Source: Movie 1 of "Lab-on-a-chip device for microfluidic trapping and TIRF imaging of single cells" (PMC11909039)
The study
The authors print three-dimensional traps on glass coverslips by two-photon polymerization, seal them in a PDMS microchannel, and flow in budding yeast (Saccharomyces cerevisiae, BY4741 background) to hold cells against the glass for TIRF microscopy, which excites only fluorophores very near the glass.

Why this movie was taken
It shows the conical trap, one of two base designs tested. The trap has a wide entrance (10-12 µm) and narrows to a small rear opening (3-4 µm); it is 14-16 µm long. Cells express the plasma membrane protein Pma1 tagged with GFP, shown in greyscale. The trap resist (Ormocomp) is autofluorescent, so trap outlines may be faintly visible. In the tests of this design, cell suspension was pumped through at 5 µL/min. Single panel; scale bar 10 µm. Not stated for this movie: the frame interval, whether it is TIRF or epifluorescence, and whether it joins several recordings. Many frames are duplicates.

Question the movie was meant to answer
How do yeast cells behave inside a conical trap, and how well are they held in position?

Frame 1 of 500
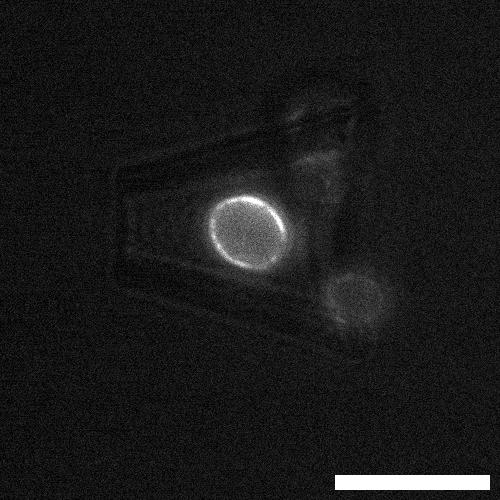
The budding yeast cell lies about midway along the cone, short of the narrow rear, so it is caught but probably not yet wedged. Its Pma1-GFP outline is an oval of about 4.8 by 4.0 µm, so even its narrow side is at least as wide as the 3-4 µm rear opening. Flow should carry cells in through the wide entrance and press them toward the rear, where a stiff, walled cell cannot easily squeeze through while fluid still drains. The film tests whether that pressure stops a cell from shifting or rotating.

Pma1 is the proton pump that uses ATP to export H+, keeping the cytoplasm near neutral and powering nutrient uptake. It is abundant, long-lived and, in other work, slow to diffuse within the membrane, so it marks the cell's edge well. Here it forms a sharp ring, meaning the focal plane cuts through the cell body; a membrane patch pressed on glass in TIRF would look like a filled disc. The ring is strongest along one side wall and round toward the entrance, and weakest on the adjoining stretch, which could reflect uneven Pma1 or a tilted cell, and may serve as a mark for rotation. No bud is visible.

A second, blurred cell sits at the entrance lip, probably at another height. Fainter signal at the opposite lip could be another cell or resist autofluorescence.

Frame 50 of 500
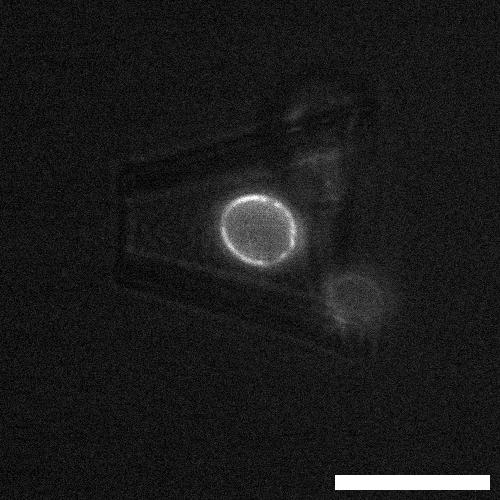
The cell is loose in the cone: it drifts about 0.7 µm toward the wide entrance, away from the rear, while the walls and the entrance cell stay put. It hardly moves until about frame 10, covers some 0.6 µm by frame 25, slips back about 0.15 µm, then resumes. Budding yeast cannot swim, so fluid or thermal motion must be moving it. Net motion against the expected loading direction suggests that little flow is pressing it rearward, perhaps because the flow is weak, paused or reversing, or because eddies form inside the trap.

The cell also probably rolls and turns, without changing shape. While it drifts, around frames 16-18, the strong Pma1-GFP arc facing the entrance breaks into shorter patches instead of sliding around the ring intact. Since Pma1 spreads slowly in the membrane, a new part of the surface rolling into focus is likelier than protein redistribution. Around frame 30 the cell's long axis and several marks on its rim then swing together by some 10-15°, as if it turned in the plane of the glass. The outline stays the same oval throughout, as a stiff walled cell's should. Bleaching may dim the signal, but would not displace or turn the ring.

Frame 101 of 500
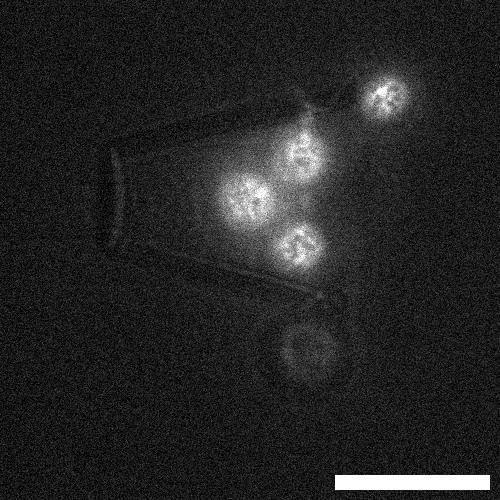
The movie has cut to another recording after a black interval: the trap outline differs, and three cells now occupy the cone where one was. These cells therefore can't be followed from the earlier one, nor can their entry be claimed as seen. Two sit abreast near the wide entrance with the third nested behind them, leaving the narrow rear empty. Their centres lie about 4.5 µm from the inner cell's, close to a cell diameter, so they probably touch it, but none is wedged at the rear. A fourth cell lies outside the lip.

The focus is now on the membrane caps near the glass, as in TIRF or low-focus epifluorescence. Pma1-GFP therefore appears as a patchy network filling roughly 3 µm discs, instead of a ring. In other work, Pma1 is excluded from eisosome-associated membrane domains (PMC5799302). The dark gaps could include such domains, but these cover only 3-5% of the plasma membrane there, so uneven contact with the glass and noise may contribute. The faint ring outside the cone is probably a cell farther from the glass.

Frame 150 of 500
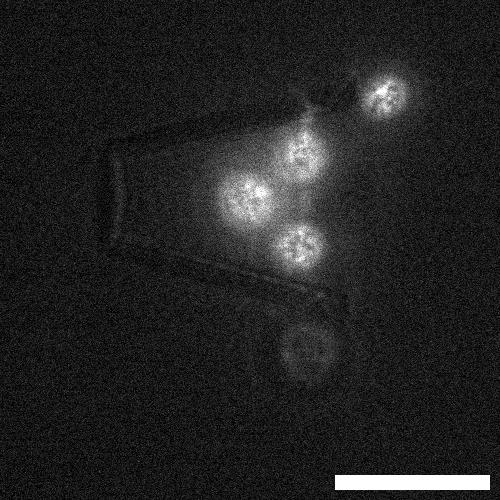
All the cells now stay put, and the three in the cone neither shift nor visibly roll, unlike the loose cell of the first recording. Each keeps its place, and the coarse Pma1-GFP pattern on its glass-facing membrane persists: the inner cell keeps its bright patch on the entrance-facing side, and the cell outside the upper lip keeps its bright ridge. Rolling would have brought new membrane to the glass and replaced these landmarks. Their persistence also fits the slow lateral movement of Pma1 known from other work, though the unknown frame interval rules out a rate; the finer flicker is within noise.

The cone cannot take all the credit, because the two cells outside it are just as still. Weak or stopped flow, or adhesion of cell walls to the glass, could hold all five. Inside, contact between neighbours may help, but with the narrow rear still empty, wedging there is not the cause.

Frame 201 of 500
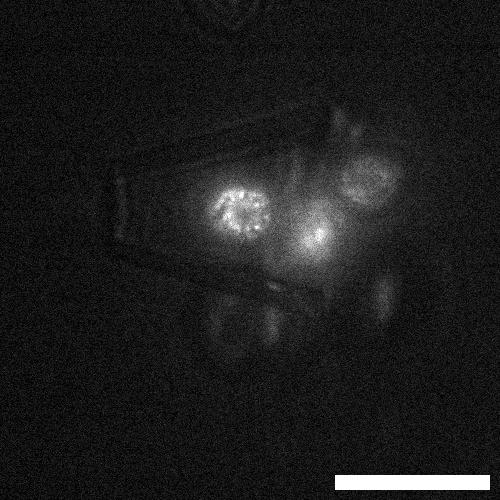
The movie has cut to a third recording after another black interval: the trap edges have changed along with every cell, so this is a new loading outcome and not a cell escaping from the previous group. One cell lies midway along the cone, a second follows about 5 µm behind it at the wide entrance, and a third, faint cell sits just outside the lip. The narrow rear is again empty, with almost 6 µm free ahead of the inner cell, so wedging is still not what stops them.

The cells probably sit at different heights. The inner cell shows Pma1-GFP as sharp dots and short ridges around a dimmer centre, clearer than before. The second shows only a small bright core in a wide haze, as if little of its membrane is in focus or near the glass. The inner cell's dim centre could be a membrane area poor in Pma1, perhaps a bud scar, or a focal plane just above the contact point. One frame cannot show how firmly any of them is held.

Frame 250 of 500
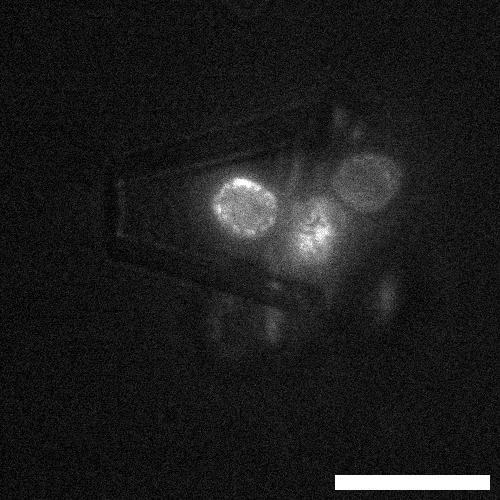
The inner cell moves on its own: after holding still for the first ten frames, from about frame 212 it slips some 0.4 µm toward one side wall within roughly ten frames and shows a different pattern of Pma1-GFP dots. Its neighbours keep their places and show no such jump, so the cell itself must have shifted and probably rolled or tilted. Pma1 diffuses too slowly in other work to explain so quick an exchange. The cell then settles with its rim brightest at that wall, and changes pose again, moving part of the way back, in the last few frames. The cone therefore keeps it inside but leaves it room to roll.

A slower change runs alongside, as the focal plane probably climbs through all the cells. The trap walls' contrast alters steadily, the second cell's small core widens into a patchy network, and the cell outside the lip becomes a larger, smoother disc. The inner cell's dots also give way to a near-continuous ring about 4 µm across around a dimmer interior. A bud scar is therefore a less likely cause of the earlier dim centre.

The second cell shows its lower cap later, so its underside probably sits higher off the glass: the cone limits sideways escape without seating every cell at TIRF depth. Nothing wedges into the rear.

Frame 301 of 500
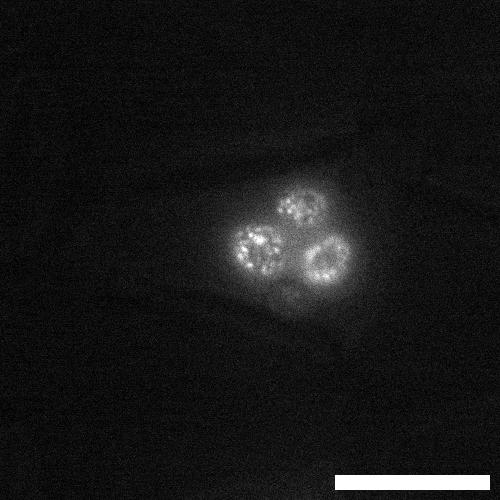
The movie has cut to a fourth recording after another black interval: every cell and the faint trap outline differ from before, so this is a new loading outcome and not a rearrangement of the last group. Three cells cluster in the wide half of the cone, and a dim fourth lies beside them, probably higher up. Multiple occupancy recurs because an entrance 10-12 µm wide admits more than one yeast cell of 4-5 µm. Again, no cell is visible at the rear.

Pma1-GFP shows as dots and short ridges in three separate discs of about 2.5-3.5 µm, so all three cells present their lower caps near the glass, more evenly than the previous group. Their centres lie only about 4 µm apart, so the rounded cells probably touch above this plane. The cell nearest the entrance has a dim centre, perhaps because its cap is cut slightly higher; a Pma1-poor bud scar is possible. Stability cannot be judged yet.

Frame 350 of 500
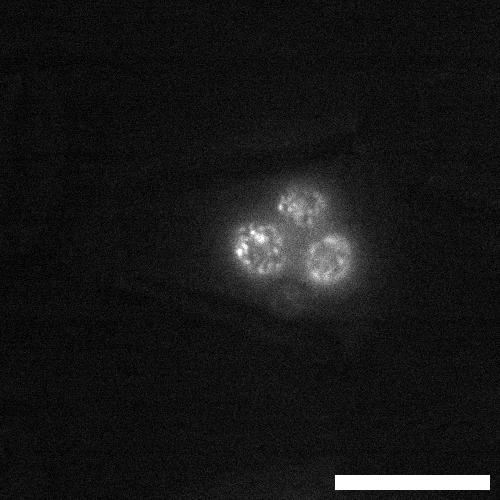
The cone now holds its cells unequally: the innermost cell and the one beside the upper wall are nearly still, while the cell nearest the entrance probably rolls in place over and over. Its Pma1-GFP cap alternates between dim-centred rings and more evenly filled, speckled discs, and the whole sequence of poses recurs about every 15 frames. The sequence repeats in the same order and does not run backward, as it would if the cell merely rocked to and fro. Meanwhile its centre circles within about 0.4 µm. Its neighbours show no such cycle, so a general focus change cannot explain it, and slow-moving Pma1 would not redistribute and return on schedule. Thermal motion alone would wander, so a steady fluid shear at the entrance most likely spins the cell; without the frame interval, its true turning rate is unknown.

The dim centre comes and goes several times per cycle, so height or tilt explains it better than a single bud scar. The innermost cell makes one small lasting step at about frame 329: its centre shifts by some 0.1 µm, its rear-side dots brighten, and the cell beside it changes slightly at the same moment, perhaps because the touching cells were nudged together. Crowding therefore limits sideways escape without fixing every cell against the glass, which matters for TIRF.

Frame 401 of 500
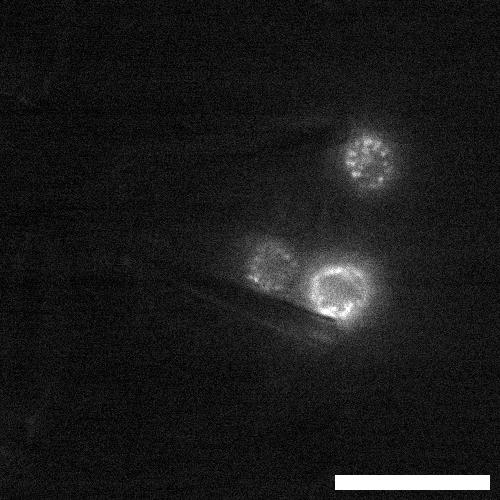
The movie has cut to a fifth recording after another black interval: the cells and wall outlines differ, so this is a new loading outcome and not the previous cluster breaking apart. Two cells now line one side wall, one partway in and one at the wide mouth, their centres about 4.7 µm apart and probably touching. A third sits at the opposite lip, just outside. A very faint oval outline in the space between them is probably another cell higher off the glass. The rear is empty, so cells are not being funnelled to the narrow end.

The lip cell's Pma1-GFP forms dots across a disc of about 3 µm, as a lower cap near the glass would. The mouth cell shows a strong ring, so it is probably cut higher up, held off the glass or tilted. Both wall-side cells are brightest where they meet the wall, and their glow ends sharply there. Flattened or tilted membrane could explain this, as could light bent by the resist, so it isn't good evidence that Pma1 gathers at contacts. How firmly they are held can't be judged yet.

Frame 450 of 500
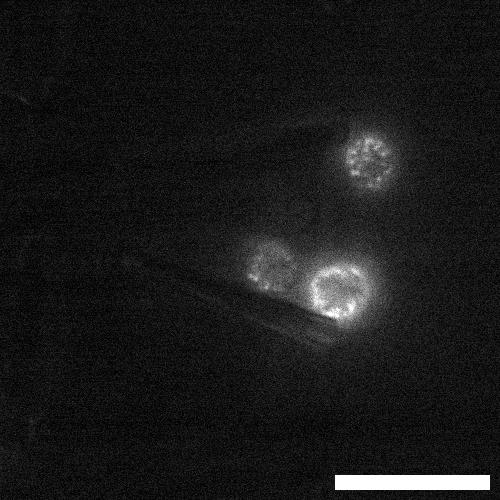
The cell at the cone's mouth keeps turning in place, so touching a wall and a neighbour does not fix its orientation. Its Pma1-GFP outline runs through a sequence of ovals, speckled rings, offset arcs and clean circles, and the same poses return about every 10 frames, some five times over. The order repeats without running backward, and marks on the rim tend to travel round in one sense, so the cell probably rolls continuously instead of rocking to and fro. Its centre moves up to about 0.5 µm and returns with each cycle, as a slightly oval cell would when rolling against a wall. The other two bright cells keep their places and dots, which argues against refocusing or stage drift, and slow-moving Pma1 could not rearrange and recover on such a schedule.

So regular a motion needs a steady drive, most likely shear from fluid passing the mouth; thermal motion would be irregular. Without the frame interval the turning rate is unknown, and a faster spin could look the same.

Its wall-facing brightness returns in many poses, fitting geometry or resist optics better than a fixed Pma1 patch. The lip cell, just outside the trap, is almost as still as the innermost one even though fluid is probably moving, so adhesion to the glass may matter more there than confinement.

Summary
Fluid can carry rounded, walled yeast into a cone whose rear is too narrow for them, but here cells settled in its middle or wide half. The movie joins five recordings separated by black frames; without a frame interval, times are frame numbers. In frames 1-50, a lone cell drifted about 0.7 µm toward the entrance and probably rolled. In frames 101-150, three cells inside and two outside stayed still. In frames 201-250, the inner cell slipped about 0.4 µm and changed pose while its neighbours stayed and the focus slowly rose. In frames 301-350, the entrance-side cell ran through the same poses about every 15 frames while two neighbours were nearly still. In frames 401-450, the mouth cell did so about every 10 frames. Neither sequence ran backward, so these cells probably rolled steadily in one direction. Pma1, the H+-exporting pump, spreads slowly in the membrane in other work (PMC5799302), so fast changes in its pattern probably report cell movement or refocusing, not protein redistribution.

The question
The movie answers partly. The cone keeps cells within its walls: none was seen escaping within a recording. It does not reliably fix position, orientation or height. The lone cell drifted (1-50), an inner cell slipped (201-250), and cells near the entrance turned over and over (301-350, 401-450). In the paper's wedge-trap movie, single cells showed small shifts but no repeating turns. Several cells often shared a conical trap (101, 301), and none wedged at the rear, consistent with an entrance wider than two cells. The firmest holding, at 101-150, cannot be credited to the cone because outside cells were almost as still. The regular turning suggests fluid was moving in the last two recordings, but flow rate, frame interval and the moment of entry are unknown, so holding strength and loading efficiency cannot be judged.

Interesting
First, cells near the entrance repeat their poses about every 15 (301-350) or 10 frames (401-450) while neighbours stay put. Shear past the mouth could spin a loosely held cell; pulses from a pump are another possibility, though an unreversed sequence fits spinning better. Confidence is high for the repetition, moderate for one-way rolling, low for its cause. Changing the flow rate during faster imaging, with beads reporting flow, would show whether the turning rate follows it.

Second, cells outside the trap can be nearly as still as those inside (101-150, 401-450). Wall mannoproteins might stick to glass, or flow may be stopped, though stopped flow is unlikely at 401-450, where a neighbour kept turning. The stillness is clear; the cause is not. Stepping the flow over coated and bare glass would separate these.

Third, Pma1-GFP forms patchy networks or dots in glass-facing caps (101, 350). In still cells the pattern persists, so it is not just noise. The gaps could be eisosome-associated domains that exclude Pma1, but these cover only 3-5% of the membrane in other work (PMC5799302), so uneven contact with the glass may add to them. Confidence is good for real patchiness, low for its cause. Two-colour TIRF with Pil1-mCherry, and a pil1Δ strain, would test this.

